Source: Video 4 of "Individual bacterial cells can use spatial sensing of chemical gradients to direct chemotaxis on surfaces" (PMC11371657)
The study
The authors use microfluidics, cell tracking and a fluorescent reporter to ask how single P. aeruginosa cells, which pull themselves over surfaces with type IV pili (twitching), sense gradients of the attractant succinate.

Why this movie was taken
It is one of 16 fields of view (three experiments) of surface-attached PAO1 ΔpilT cells expressing PilT–YFP, a fusion to the pilus retraction motor. YFP is shown in white/grey. Succinate runs from 0 to 2 mM across a Y-shaped channel, and its direction is reversed by 180° during filming. False-colour blue is dye; in videos 1–9 it marks the medium WITHOUT succinate, so black is the succinate side. The bottom arrow points towards increasing succinate. Flow runs top to bottom. YFP was imaged about every 2.5 min; the printed clock runs from 0.0 to 57.5 min. The movie includes pauses, and scored cells are labelled. No scale bar is visible; a cell is about 0.9 µm wide.

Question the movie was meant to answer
In cells that are not moving, does the PilT–YFP distribution change after the gradient is reversed, and if so, how does it relate to the gradient direction?

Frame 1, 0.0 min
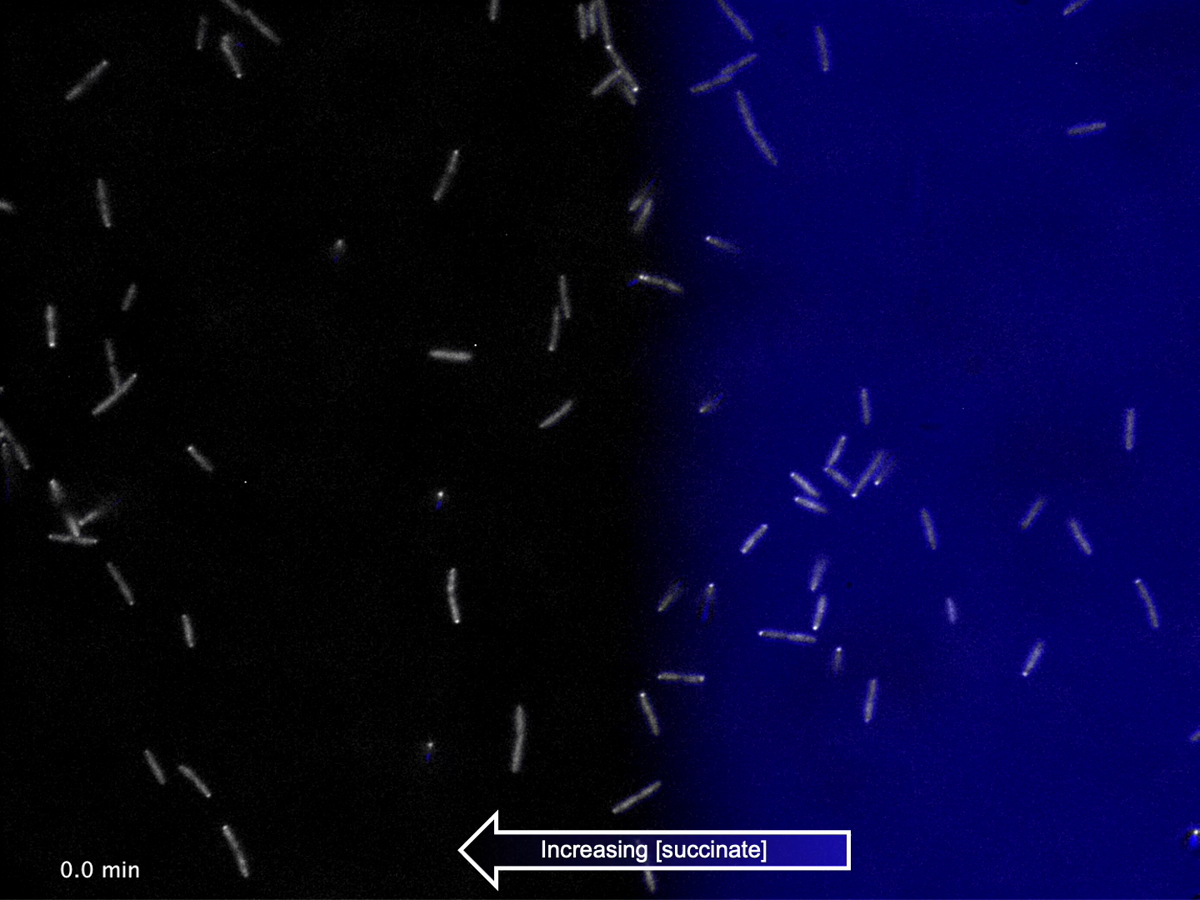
These Pseudomonas aeruginosa rods are attached to a surface, where they move by twitching: type IV pili extend from a pole, grip the surface and retract, pulling the cell along. In other work, the ATPase PilB drives pilus assembly and PilT powers its retraction, while the Pil–Chp chemosensory system regulates pilus activity. Here PilT–YFP stands in for the missing native PilT, so its signal shows where the retraction motor gathers, though not whether pili are pulling.

The experiment asks whether a stationary cell moves its motor between poles when the gradient flips, which would suggest it can sense direction without travelling through the gradient.

At the start, succinate is high in the dye-free stream and falls across the boundary into the dyed stream; cells near that boundary should experience the steepest gradient. PilT–YFP fills most cell bodies and is concentrated in polar foci, in some cells at one pole, in others at both, and in many only weakly. Several cells near the boundary on the low-succinate side carry their brighter focus at the pole facing succinate, but others do not, so one frame establishes no bias. Compact, very bright spots are probably cells standing on end, whose poles cannot be compared. Motility cannot be judged yet.

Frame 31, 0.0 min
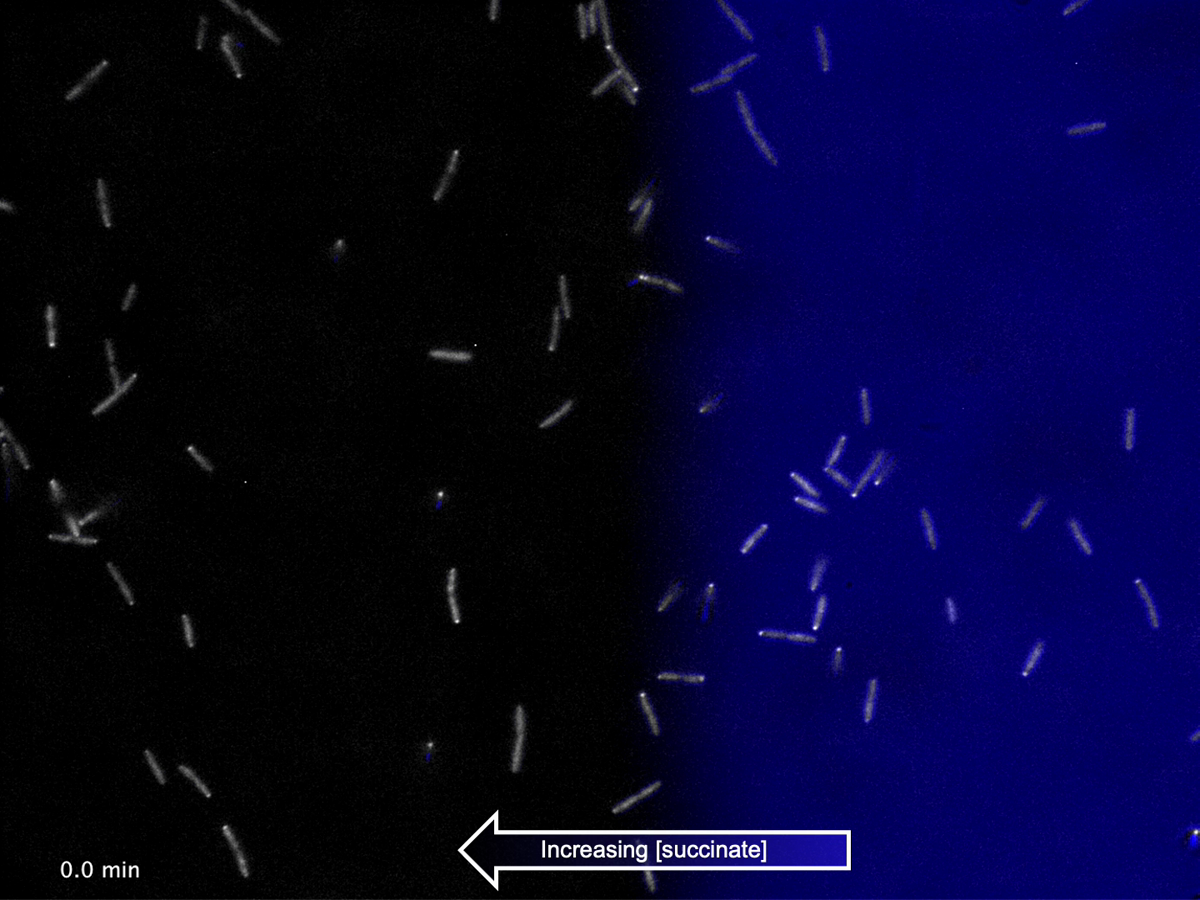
The cells have had no time to respond: the clock still reads 0.0 min and every rod keeps the same position and PilT–YFP pattern, so this is the movie's opening pause. The unchanged polar foci therefore say nothing about how stably PilT is held at a pole, and the fixed positions do not yet show that these cells are stationary.

What the pause does give is the starting state for each cell. In the cluster on the low-succinate side, some rods carry one dominant PilT–YFP focus, while neighbours in much the same succinate environment have only diffuse signal. That variation probably reflects each cell's own recent history of pilus activity and division as well as any gradient sensing, so the useful comparison will be each cell with itself, before and after the reversal.

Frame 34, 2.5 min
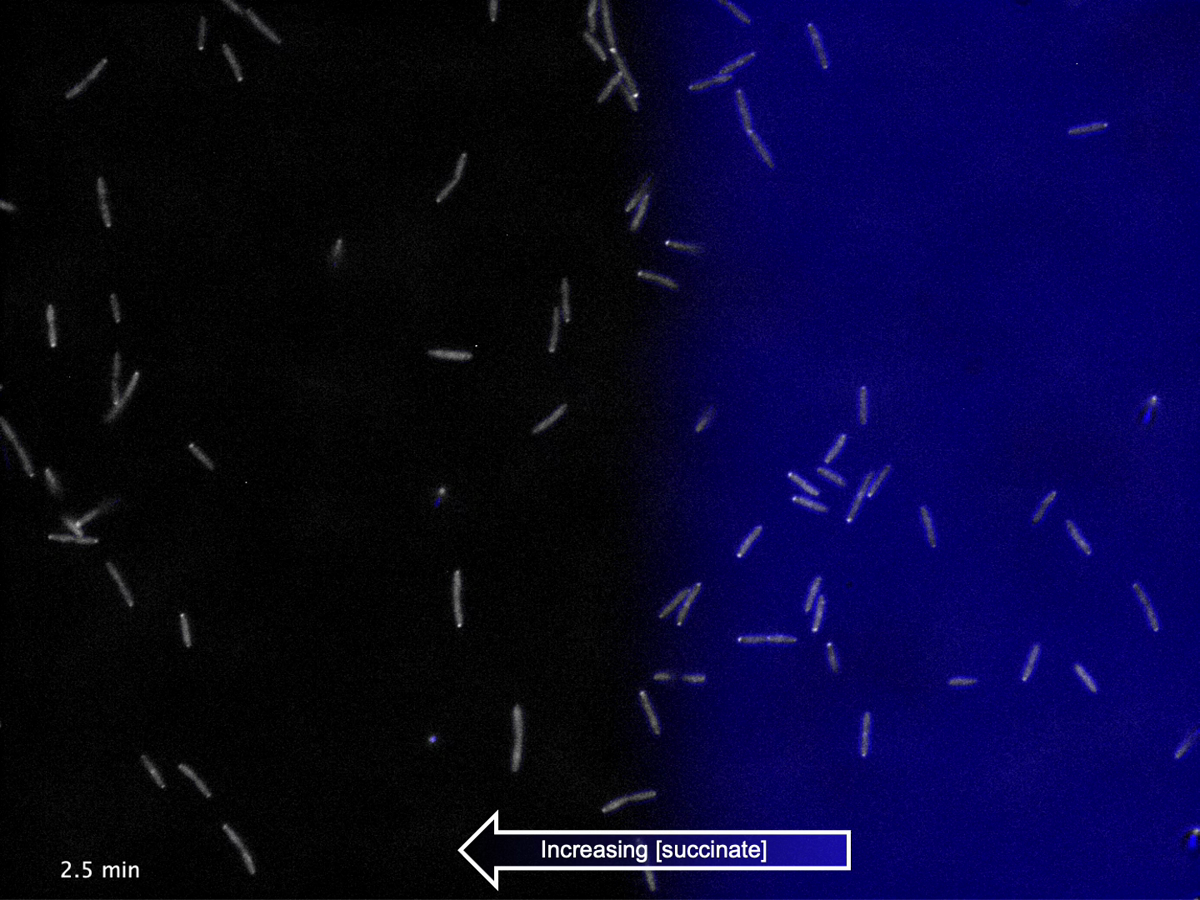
The first interval separates moving cells from stationary ones, while the gradient keeps its direction. A long rod on the low-succinate side has shifted nearly three cell widths toward succinate, with a PilT–YFP focus at its leading pole; because this runs across the flow, pilus-driven twitching is more likely than drift. That would mean PilT–YFP can power retraction.

Division is already under way. A constricted rod at the boundary now lies as two short daughters with a gap between them. The long moving rod shows a faint focus at mid-body, and with a similar mid-body focus and a bend in a long cell further upstream, this suggests late division, with PilT collecting where new poles form. That matters because division can change a cell's polarity without any gradient sensing.

Several rods in the cluster have barely moved and keep their dominant focus at the same pole, a first hint that polarity can last for minutes under a steady gradient. Others have settled flat from a tilted posture, which changes how bright each pole looks, so their apparent changes in PilT balance should not be counted.

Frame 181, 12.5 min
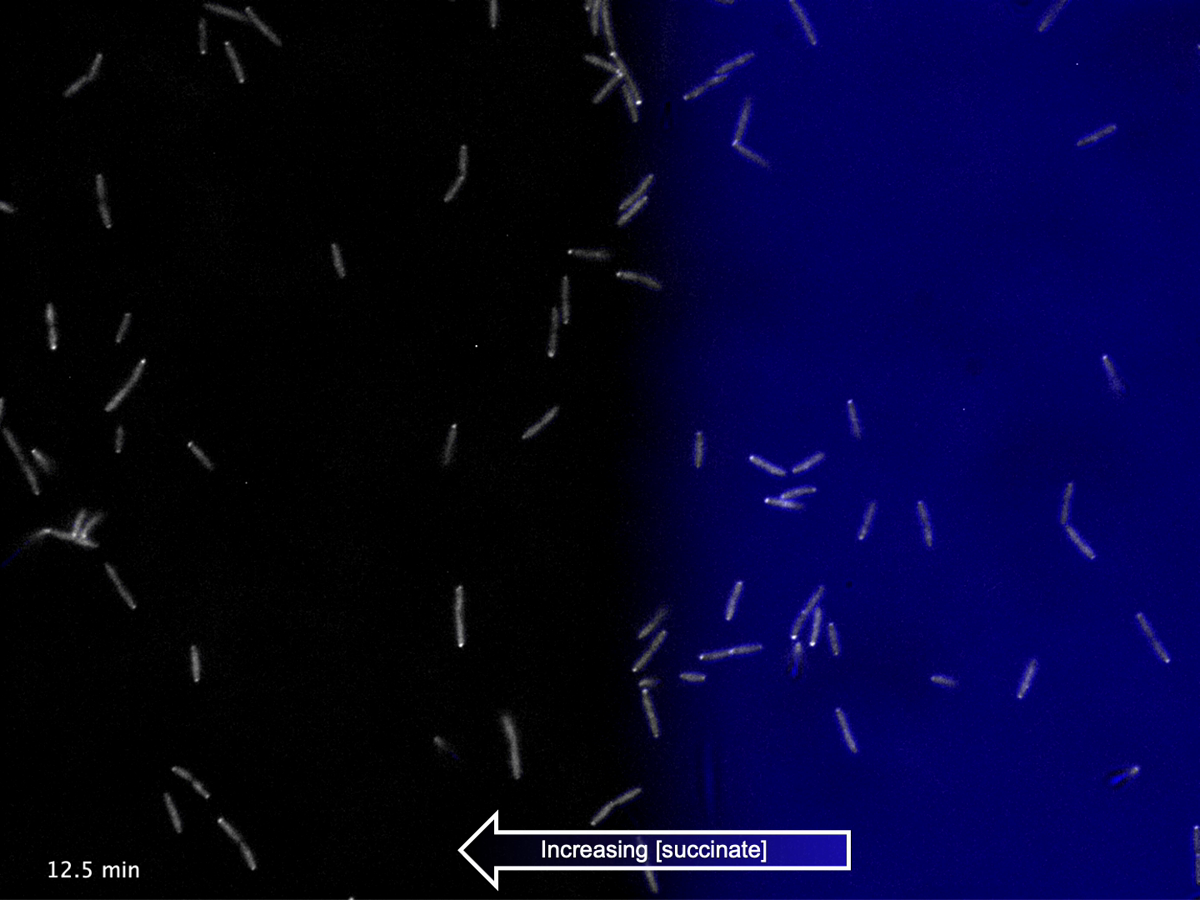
Twitching cells are now spreading apart from stationary ones, under a gradient that has not yet reversed. Near the boundary, one rod has crossed into the high-succinate stream, travelling about thirteen cell widths (12 µm) since 2.5 min, with PilT–YFP concentrated at its leading pole. Its path crosses the flow, so pilus retraction probably drives it. The rod just downstream follows more slowly, about three widths, also focus-first. Another strongly polarized rod left the cluster focus-first but travelled mainly downstream, where flow may have helped.

By contrast, a rod at the boundary stays put and keeps its dominant focus at the same, upstream pole. That extends the evidence for stable polarity and makes it a useful baseline for the reversal.

The long upstream cell has folded into a V with PilT–YFP at its hinge, strengthening the case for late division; the other long rod keeps its mid-body focus without separating. One compact spot has become a flat rod, supporting the upright-cell interpretation.

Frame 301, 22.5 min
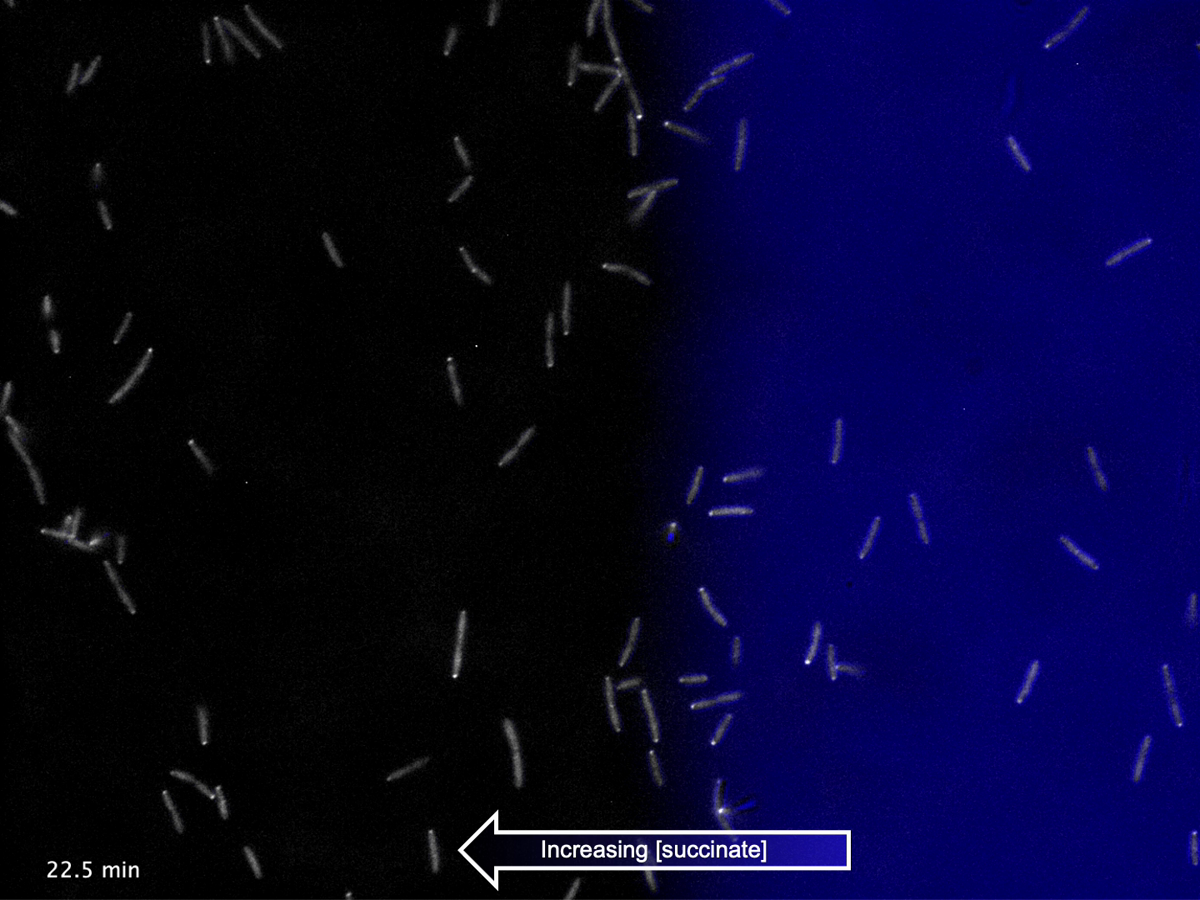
Division is now redistributing poles across the population, still under the original gradient. The V-shaped cell upstream and the long rod with the mid-body focus have both separated into daughters, which confirms the late-division reading. Several bent or constricted cells in the high-succinate stream have separated too. One V-cell daughter has moved about nine cell widths toward succinate with a PilT–YFP focus leading, and that pole probably comes from the old hinge. Its direction could therefore reflect where division left PilT rather than gradient sensing.

Twitching continues alongside. The rod that had crossed the boundary goes about fourteen cell widths (13 µm) further up-gradient, focus-first. On the high-succinate side another rod advances about nine widths upstream with its focus leading; travel against the flow rules out passive drift and strongly suggests that PilT–YFP supports retraction.

Deep in the low-succinate stream, a nearly stationary rod keeps its focus at the downstream pole for all ten minutes. Such cells, if they do not divide, are the cleanest baseline for the reversal.

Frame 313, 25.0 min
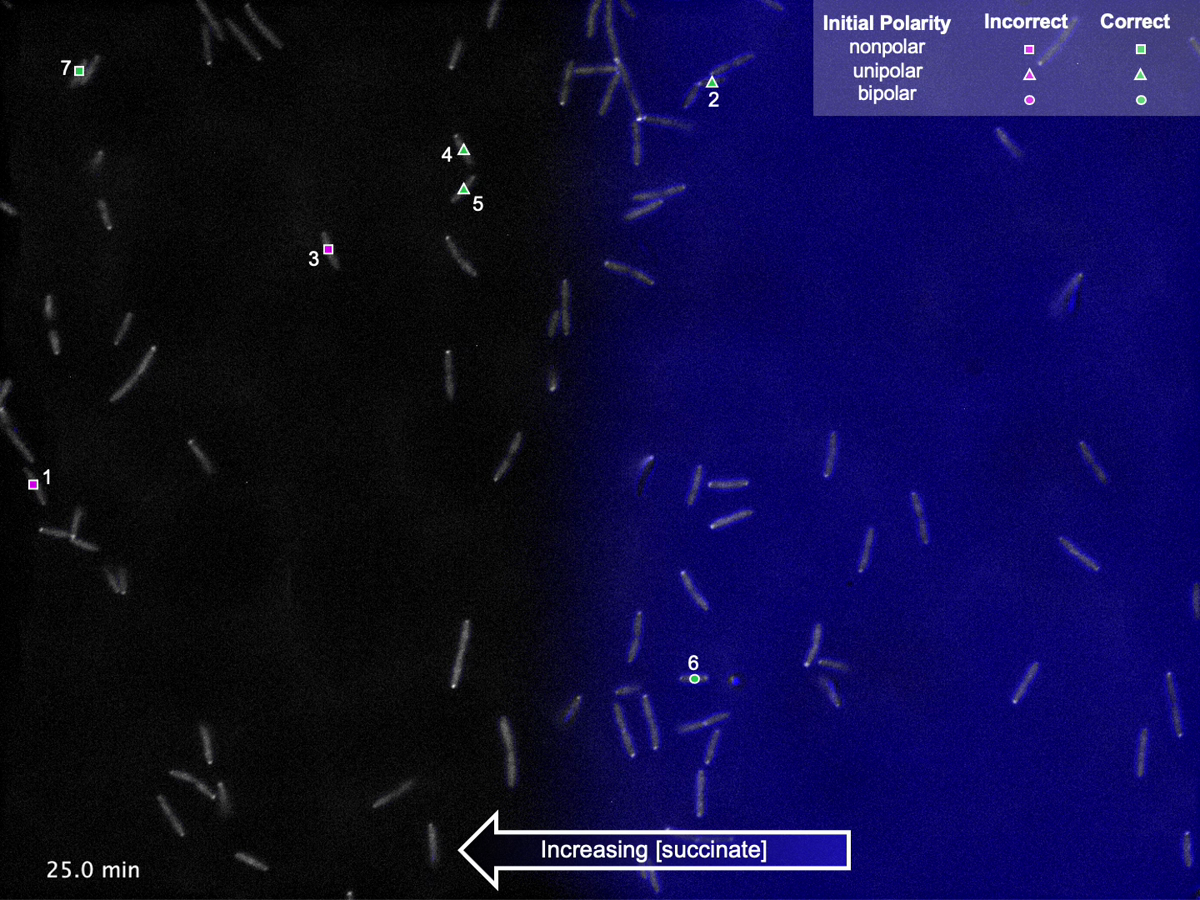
The cells are still under the original gradient direction, but their succinate supply is already shifting: the boundary has moved about thirteen cell widths (12 µm) into the succinate stream, probably as the inlet flows begin to change. Cells it has swept past, such as a rod that has barely moved just beyond the old boundary, now experience less succinate without moving, so a temporal cue accompanies the spatial one.

The seven scored cells show how different the starting states are. Three are classed as nonpolar, three unipolar and one bipolar. To repolarize, a nonpolar cell must build a PilT–YFP focus, a unipolar cell must shift its balance between poles, and a bipolar cell must favour one. The correct (five) and incorrect (two) labels probably score the later response, since no repolarization is visible yet. At least five of the seven (1, 2, 4, 5 and 7) lie beside or end to end with a cell that was joined to them as one long or bent rod earlier, so each has, or soon will have, a pole newly made by division. Outside this set, a long rod in the succinate stream keeps its downstream focus, so polarity still persists. The general dimming of cells probably reflects imaging rather than PilT loss.

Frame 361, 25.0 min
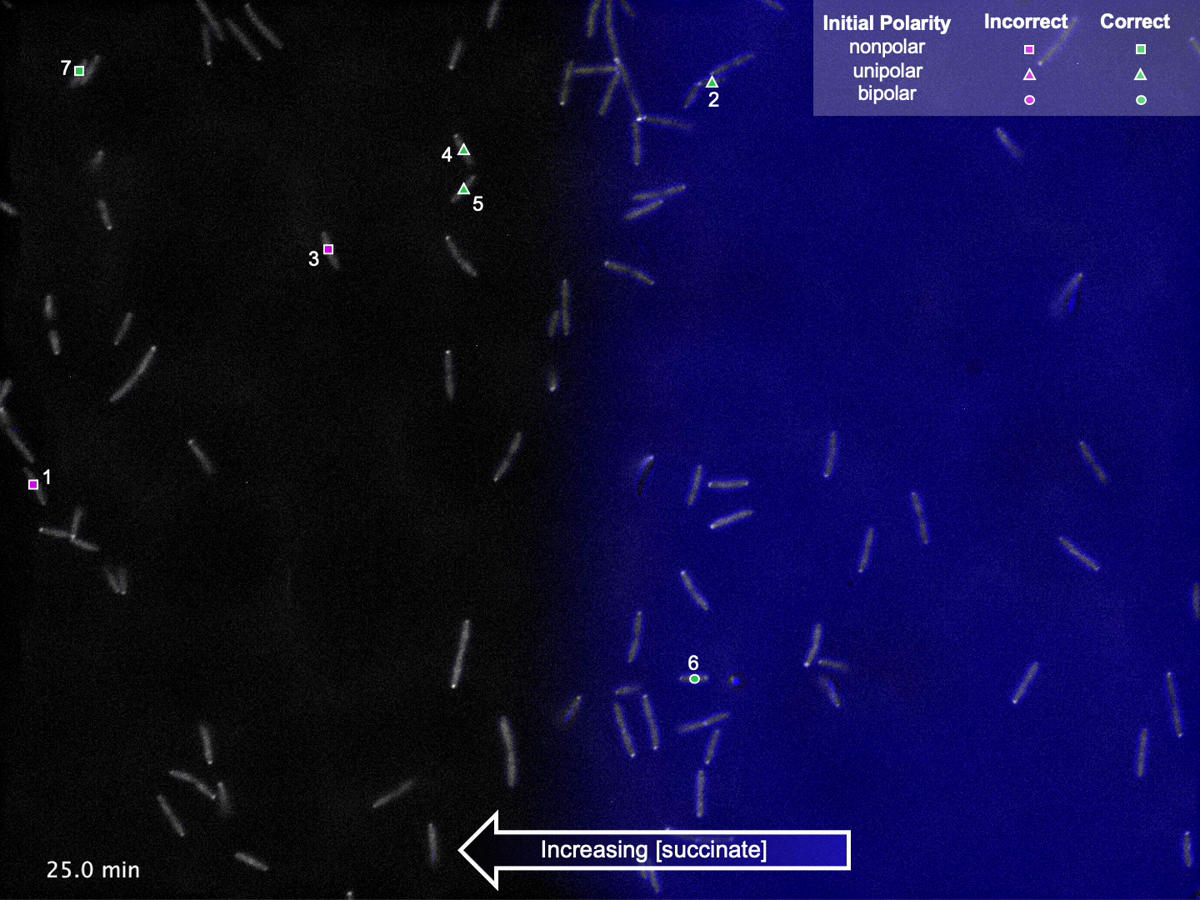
The cells have had no further time to respond: the clock is still at 25.0 min and every rod keeps its position and PilT–YFP pattern, so this pause says nothing about how stable polarity is.

It does show what each scored cell may be about to face. Cells 1, 3, 4, 5 and 7 lie in the succinate stream and should lose it when the streams swap. Cells 2 and 6 lie in the succinate-poor stream, but only since the boundary moved; until 22.5 min both sat within it. They would gain succinate if the streams swapped around the present boundary, yet see little net change if it returned to its old place. Both groups include cells labelled correct. If those labels do score the later response, a simple rule based on succinate falling would not easily explain it, although the temporal cue for cells 2 and 6 is uncertain. The two incorrect cells, 1 and 3, both start nonpolar and sit well away from the boundary, where the gradient is probably shallow; cell 7 is similarly placed yet correct, so the pattern is only suggestive.

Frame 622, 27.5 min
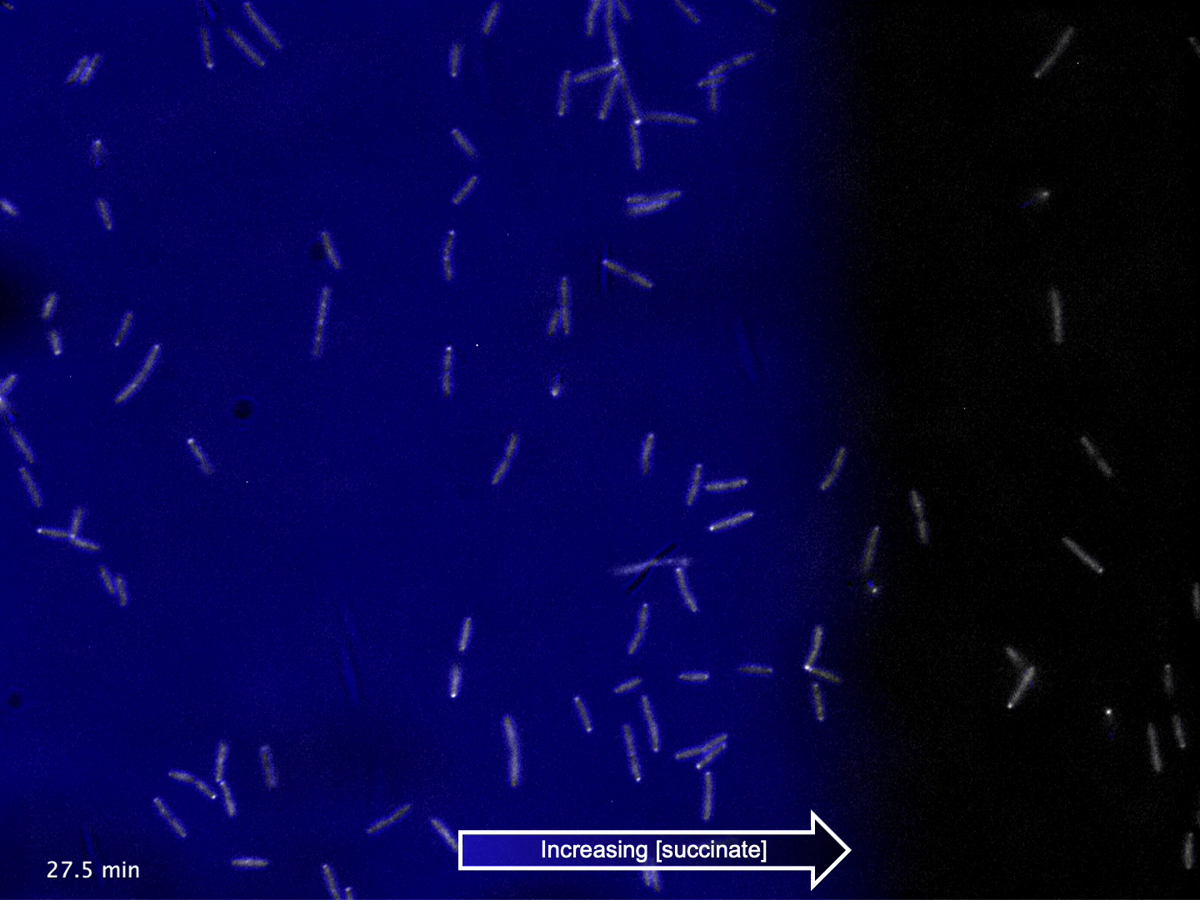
The gradient has now reversed: within one imaging interval, cells in the former succinate stream have lost their supply, and those beyond the new boundary have gained it. The motor has mostly not followed. A nearly stationary rod on the low-succinate side keeps its dominant PilT–YFP focus at the pole that used to face succinate and now faces away, although its other pole is somewhat brighter than before. Scored cell 6, bipolar until now, also leans slightly toward its new up-gradient pole, but its balance wavered as much at 17.5 min. Another rod, deeper in the newly depleted stream, keeps its old up-gradient focus. Repolarization therefore probably takes longer than this, perhaps because PilT must leave one pole and be recruited to the other.

The boundary has overshot its original place by about fifteen cell widths (14 µm), so cells 2 and 6 still lie in dyed, succinate-poor medium and have not yet received a clear rise in succinate.

Division continues too: a long rod in the depleted stream has separated, and its downstream daughter retains the bright focus at the old pole, so polarity can be inherited through a reversal. Scored cells 1 and 2 have also come apart from their sisters.

